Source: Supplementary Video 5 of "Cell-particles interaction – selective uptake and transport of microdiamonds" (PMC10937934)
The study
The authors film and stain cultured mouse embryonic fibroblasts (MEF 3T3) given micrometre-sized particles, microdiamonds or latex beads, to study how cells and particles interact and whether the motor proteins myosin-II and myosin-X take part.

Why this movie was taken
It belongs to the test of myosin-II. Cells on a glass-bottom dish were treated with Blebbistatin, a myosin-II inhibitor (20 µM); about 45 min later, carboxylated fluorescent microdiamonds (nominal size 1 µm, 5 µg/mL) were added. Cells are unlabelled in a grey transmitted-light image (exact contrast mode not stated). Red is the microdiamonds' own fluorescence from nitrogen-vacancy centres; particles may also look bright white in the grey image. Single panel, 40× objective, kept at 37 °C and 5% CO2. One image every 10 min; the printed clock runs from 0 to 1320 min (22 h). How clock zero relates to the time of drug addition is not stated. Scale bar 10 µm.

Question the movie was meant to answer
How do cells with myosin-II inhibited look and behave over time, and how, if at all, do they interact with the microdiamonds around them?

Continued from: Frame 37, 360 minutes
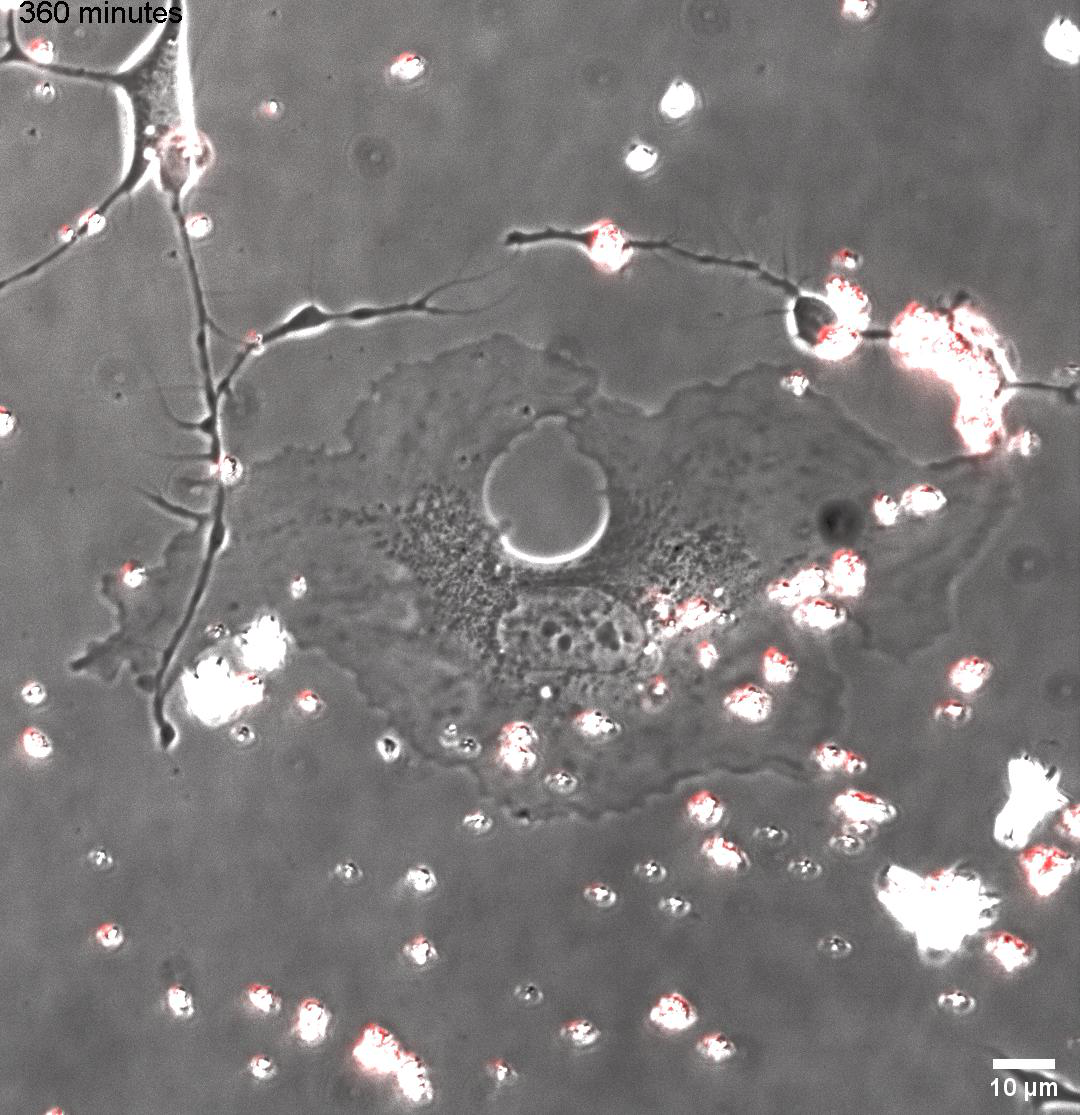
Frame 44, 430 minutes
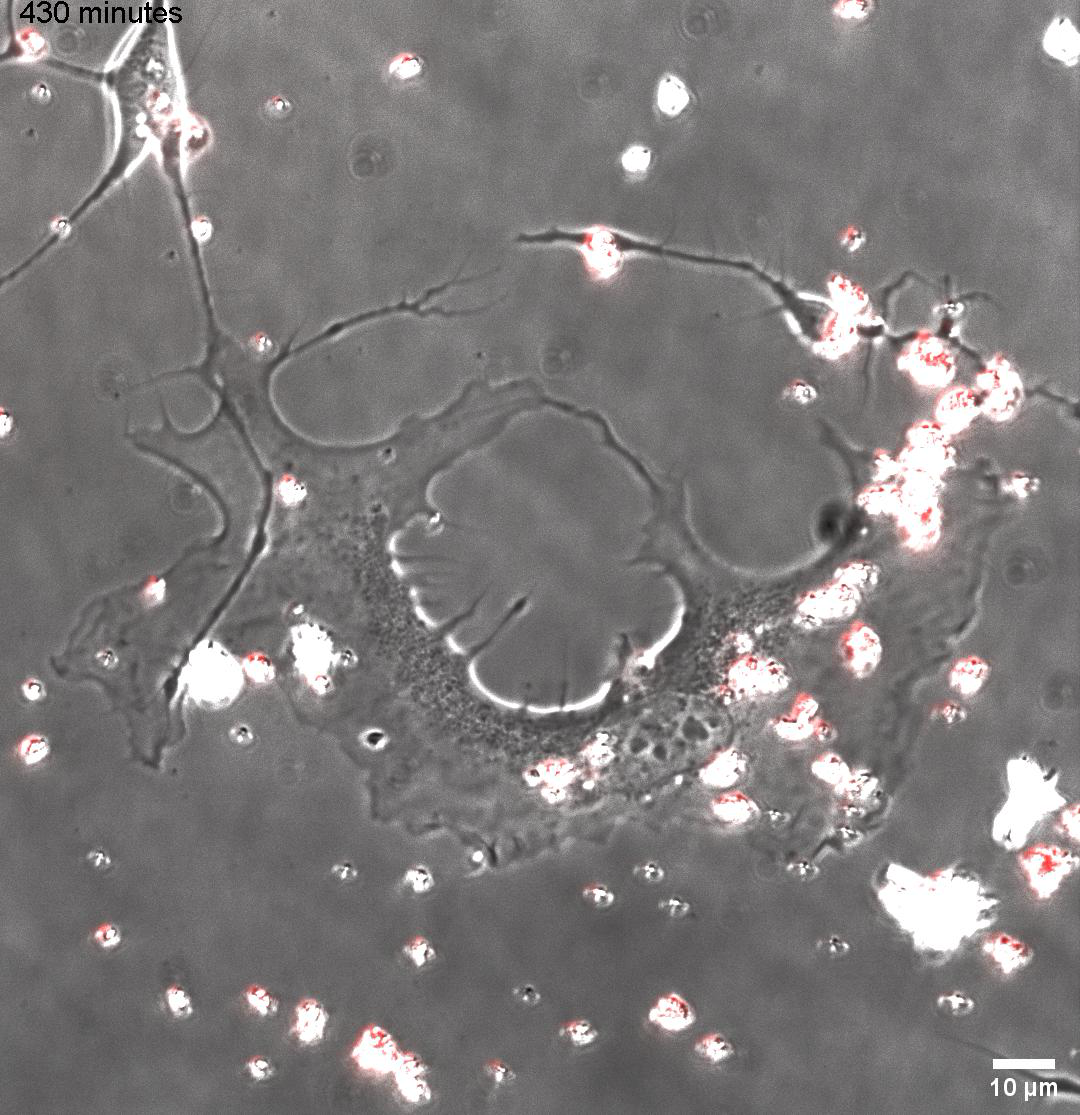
The central fibroblast is failing to hold its repaired lamella. Its enclosed hole widened from about 20 to 50 µm, first as a smooth, rounded opening, then with a scalloped rim crossed by spikes and threads, probably retraction fibres at remaining adhesions. This supports net rim tension outweighing local protrusion, without showing whether residual myosin-II or passive membrane and cortical tension supplies it. A narrow cytoplasmic bridge still closes the hole, while the adjoining outer lamella retreated about 30 µm into a bay.

The expanding rim probably pushed the nucleus, which shifted about 23 µm away, with granular cytoplasm crowded into a crescent. The opposite, nucleus-side margin kept advancing; several newly covered microdiamonds moved roughly 4-8 µm inward. The arm's main mass also strung out, its near end moving about 20 µm bodyward and rejoining the two clumps that had left. Arm retraction or actin flow could explain this.

Lamella again webs the neighbour's branches, partly overlapping the central cell. Its tail bowed, and its tip became indistinct only at the end, so release is uncertain.

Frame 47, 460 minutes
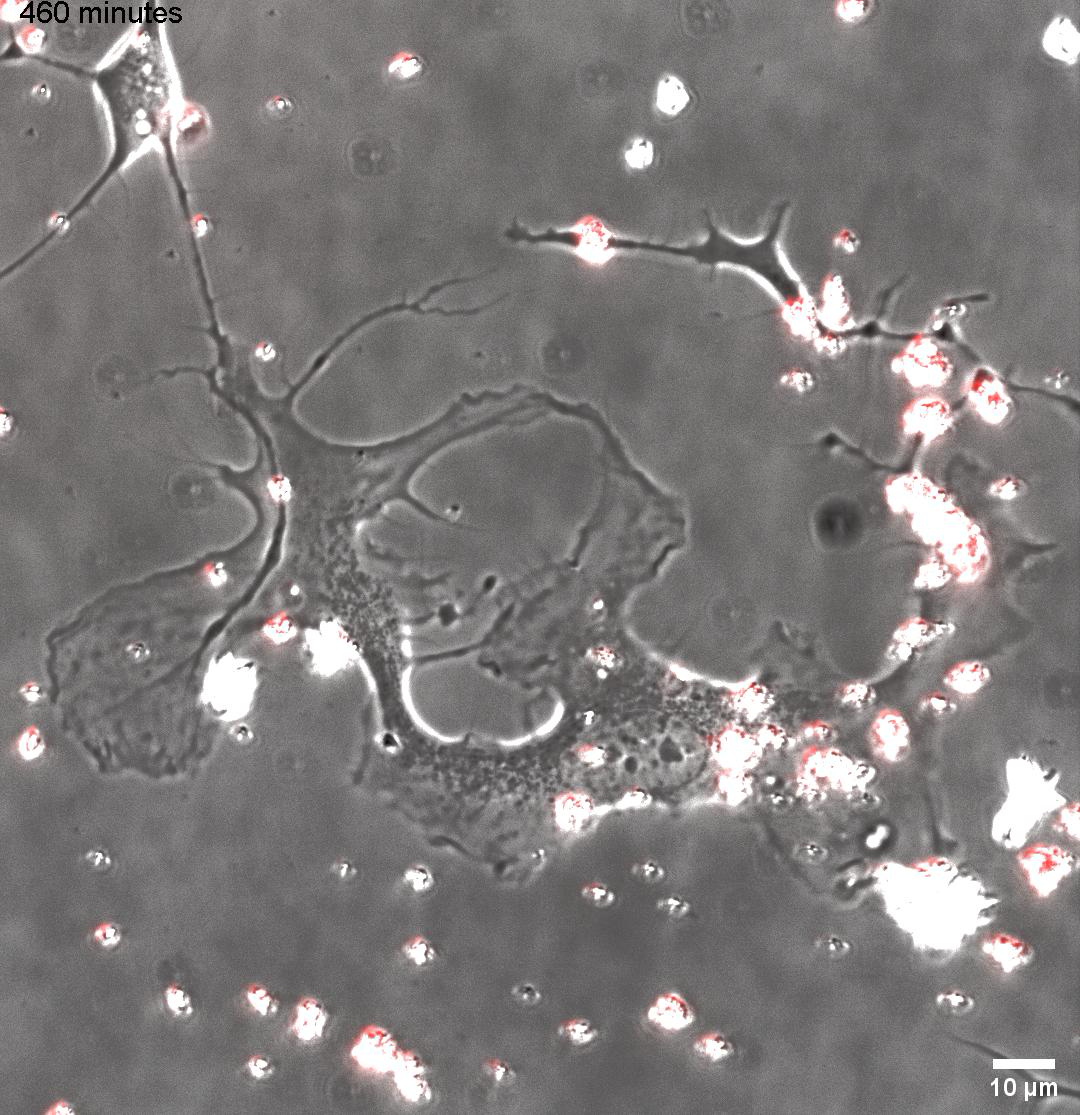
The central fibroblast is again answering retraction with protrusion, so the hole's expansion was no stable victory of rim tension. Its bridge first thinned nearly to a thread. New lamella then climbed this remnant and spread across the hole, splitting it into two openings, probably through branched actin assembly on surviving adhesions. Elsewhere the cell withdrew: the outer bay deepened by nearly 20 µm, the nucleus-side margin drew inward, and granular cytoplasm near the overlapped end narrowed to a neck with bare glass on both sides. Losing contraction evidently does not prevent local retraction.

Microdiamonds followed different regions. Several clumps gathered beside the nucleus, but two near the deepening bay moved roughly 15 µm along with the deforming cell, one back toward the arm. Local cytoplasmic or cortical deformation therefore competes with inward transport.

The neighbour's tail now ends in a rounded lamellar fan, largely separated from the central cell. Who owns the fan remains uncertain because the cells had overlapped.

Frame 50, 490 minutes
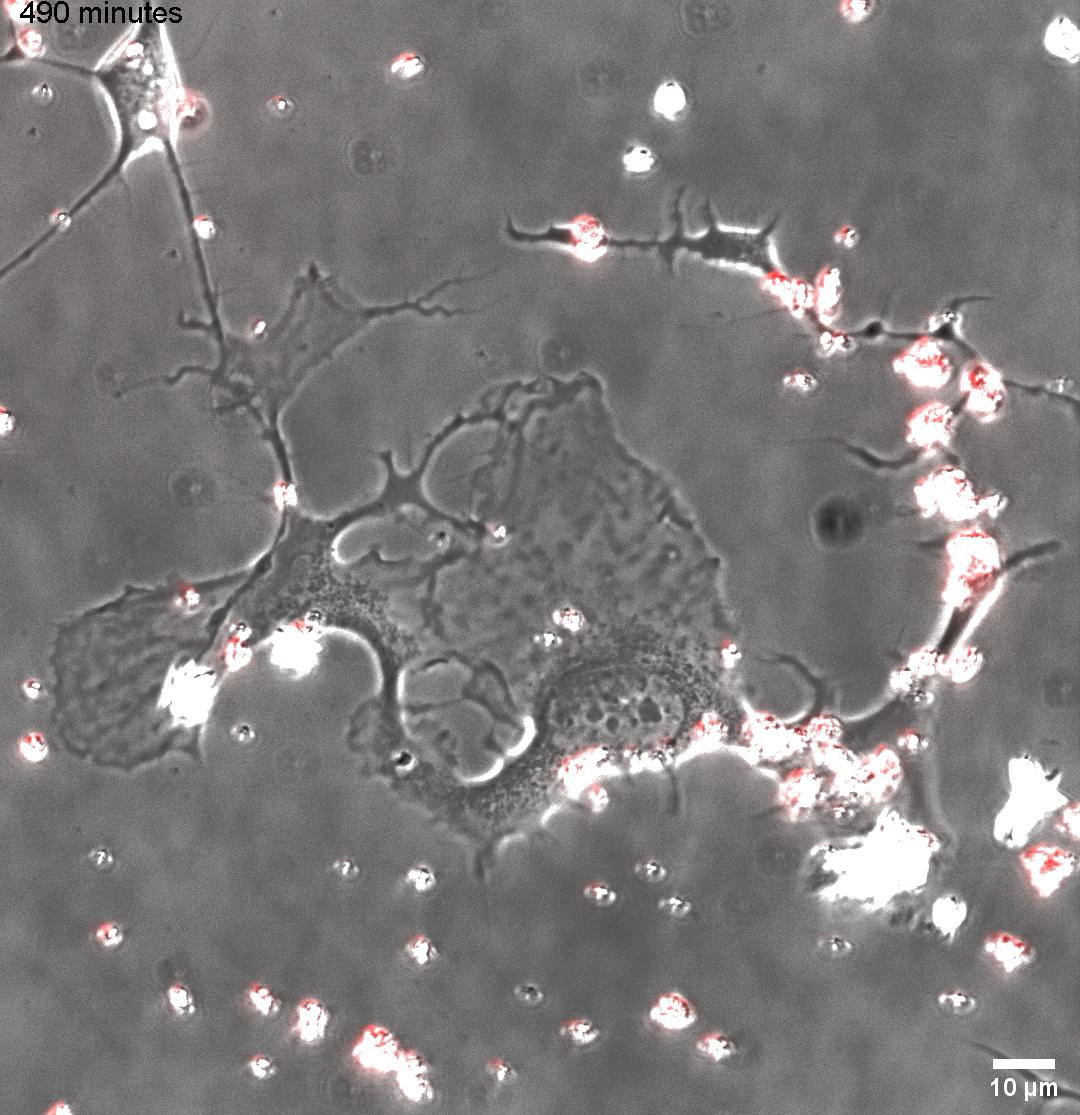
The central fibroblast is rebuilding a broad lamella on one flank while retracting the other, so it briefly looks more polarised without the contraction that normally coordinates front and rear. New lamella filled much of the upper opening and pushed about 16 µm into the outer bay, fast enough for actin polymerisation; thin sheets then entered the lower opening. On the nucleus-side flank, lamella withdrew into smooth arcs with a few trailing fibres. The nucleus shifted about 9 µm toward the advancing sheet, probably displaced by this shape change.

The retreating flank packed its microdiamonds into a tighter row and cluster beside the nucleus. It apparently also drew in a jagged object over 15 µm wide by about 12 µm, while another on bare glass stayed put. So some jagged-object movement is probably cell-driven rather than just loose settling, and surface attachment suffices for transport. On the arm, the main mass split as supporting lamella collapsed into a strand.

The neighbour's branches gained a small web of lamella.

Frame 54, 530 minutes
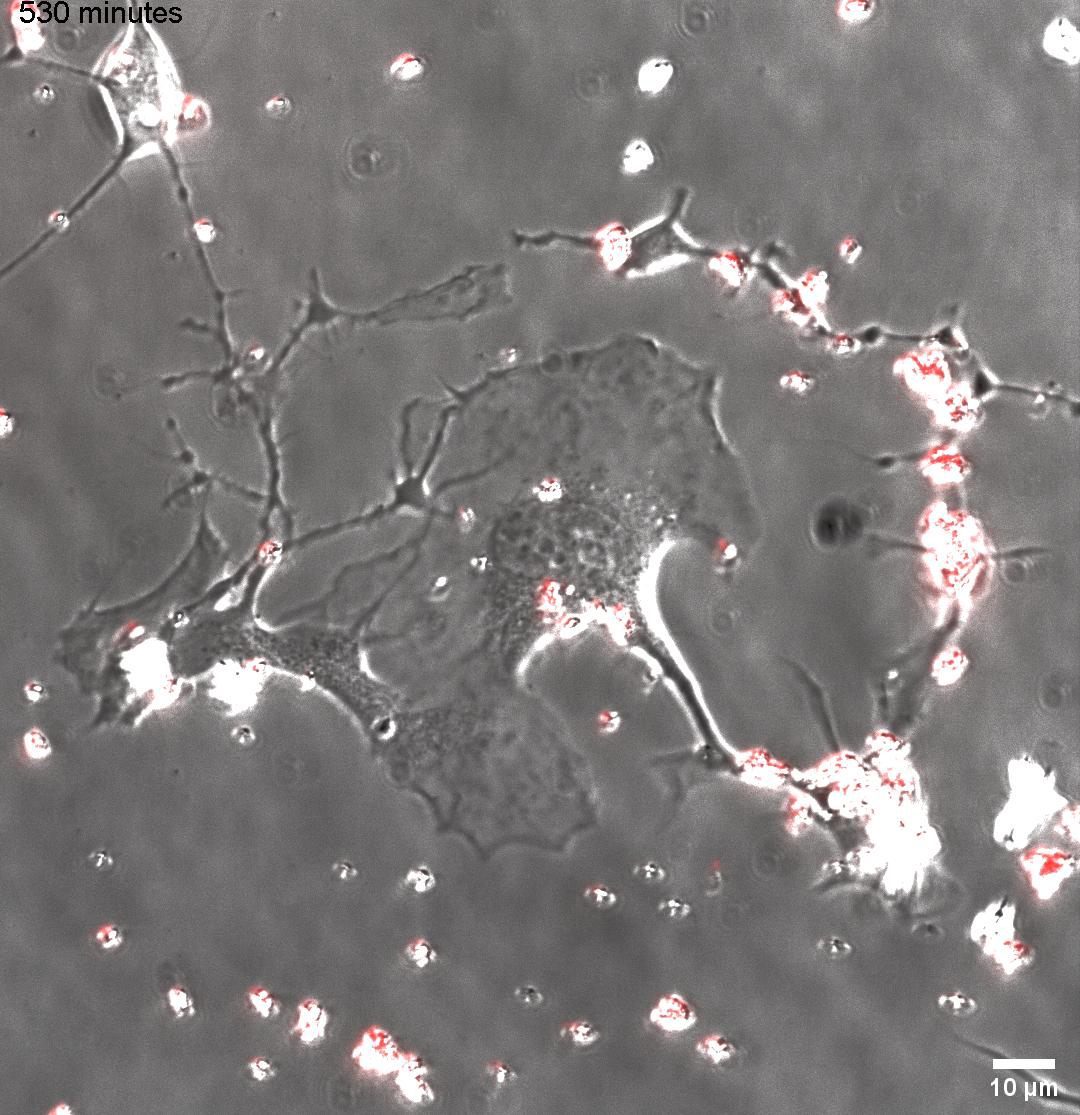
The central fibroblast is moving its body into the advancing lamella and leaving its microdiamond-laden arm behind, so substantial translocation persists under blebbistatin. The nucleus moved roughly 25-30 µm in 40 minutes, with granular cytoplasm alongside it, while the region connecting it to the arm drew out into a straight, thick-edged tether. That shape suggests tension, perhaps from membrane and cortex or residual myosin-II; lamellar traction or microtubule motors could help move the body.

Microdiamonds ahead of and behind the nucleus travelled with it, favouring bulk carriage by the cell body over independent transport here. The main basal cluster stayed behind and became packed against the jagged object, while nearby clumps on the arm merged as well.

The lower opening first became a smooth arc. Its narrow bridge gave way between 510 and 520 minutes, then lamella spread across much of the former opening and outward as a broad lobe by 530, replacing tension-dominated rim with protrusion. The fan beyond the overlapped end shrank, and the neighbour's web collapsed while one branch grew a lamellar paddle.

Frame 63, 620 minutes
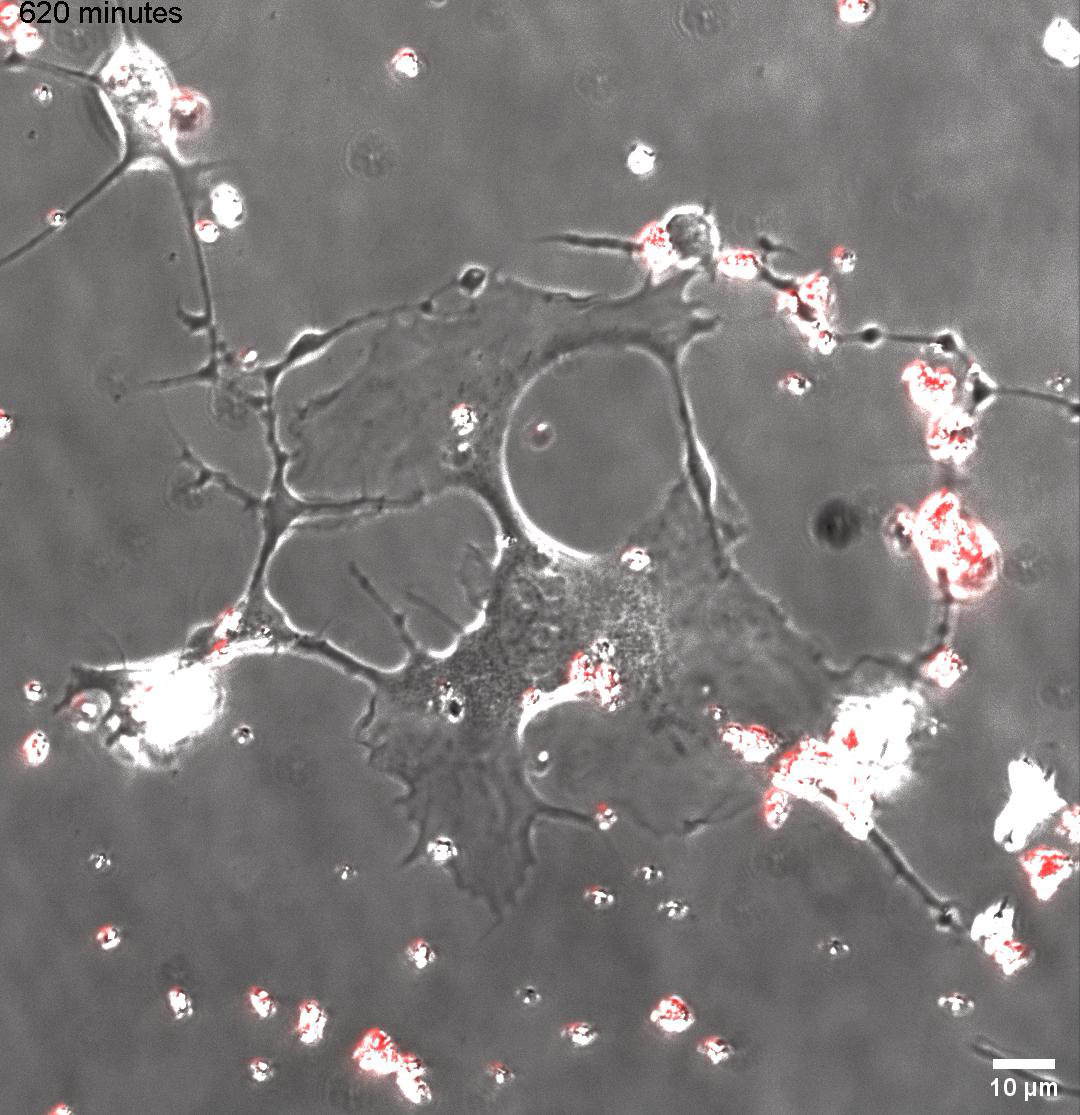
The central fibroblast is reconnecting with the microdiamond-laden arm it seemed to be leaving, so that separation was reversible. Lamella grew from both sides of the tether within 30 minutes and by 580 minutes formed a broad sheet reaching the basal cluster. This suggests actin assembly overtook tension along the tether.

Tension-like retreat continues elsewhere. The arc beside the nucleus deepened, and by 620 minutes the front lobe and new sheet enclosed it as a smooth hole about 30 µm wide. A second opening widened toward the overlapped end, and the lower lobe shrank to a ragged fan.

Microdiamonds moved in opposing directions: the cluster beside the nucleus shifted about 13 µm toward the arm, while another clump moved about 18 µm away from the nucleus into the upper lamella. This argues against one centripetal flow and favours carriage by local deformation. The jagged object on the arm swung bodyward, and two at the overlapped end were packed together as the fan collapsed.

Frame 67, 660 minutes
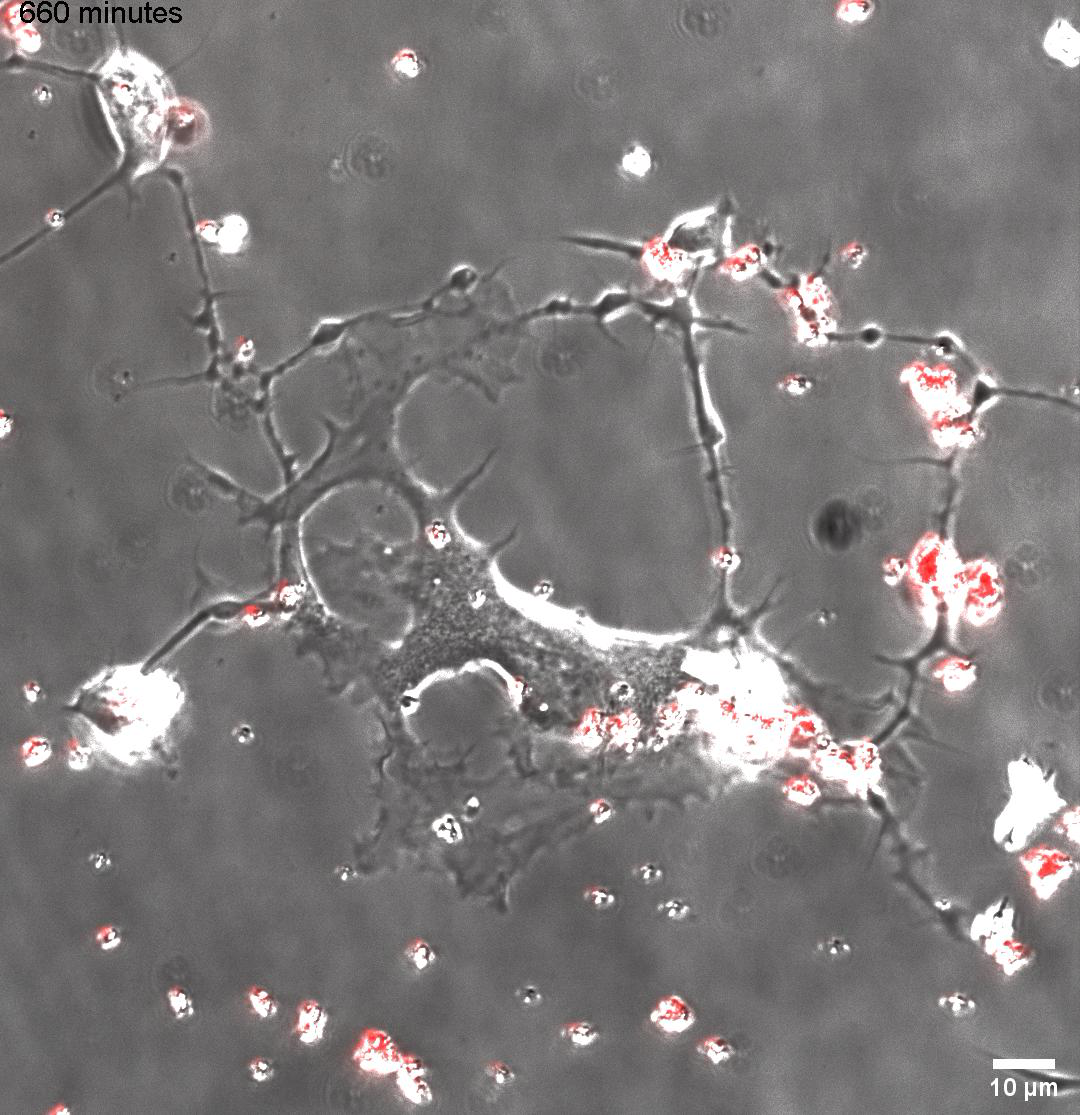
The central fibroblast is trading thin lamella for a thicker, elongated body, drawing its cargo in as it does so. The reconnecting sheet narrowed, then collapsed to a thread between 640 and 650 minutes, and the upper lamella shrank to a ragged web. The enclosed hole thereby widened from about 30 to 50 µm, and granular cytoplasm now lies along its smooth, thickened rim. Such an arc again suggests tension, whether residual or passive.

Still, the cell kept its link to the basal cluster. The jagged object there came about 23 µm bodyward, with part of the cluster against it, while other microdiamonds stayed on the thinning, spiky arm. The clump that had moved outward through the upper lamella returned about 19 µm, and another slid sideways onto the thread's base. Both tracked collapsing lamella, supporting carriage by local deformation.

Protrusion persists: lamella filled most of the opening toward the overlapped end before a smaller arc reopened, and the lower lobe broadened toward the cluster. At the overlapped end, lamella collapsed into a thin process tethering the packed jagged material.

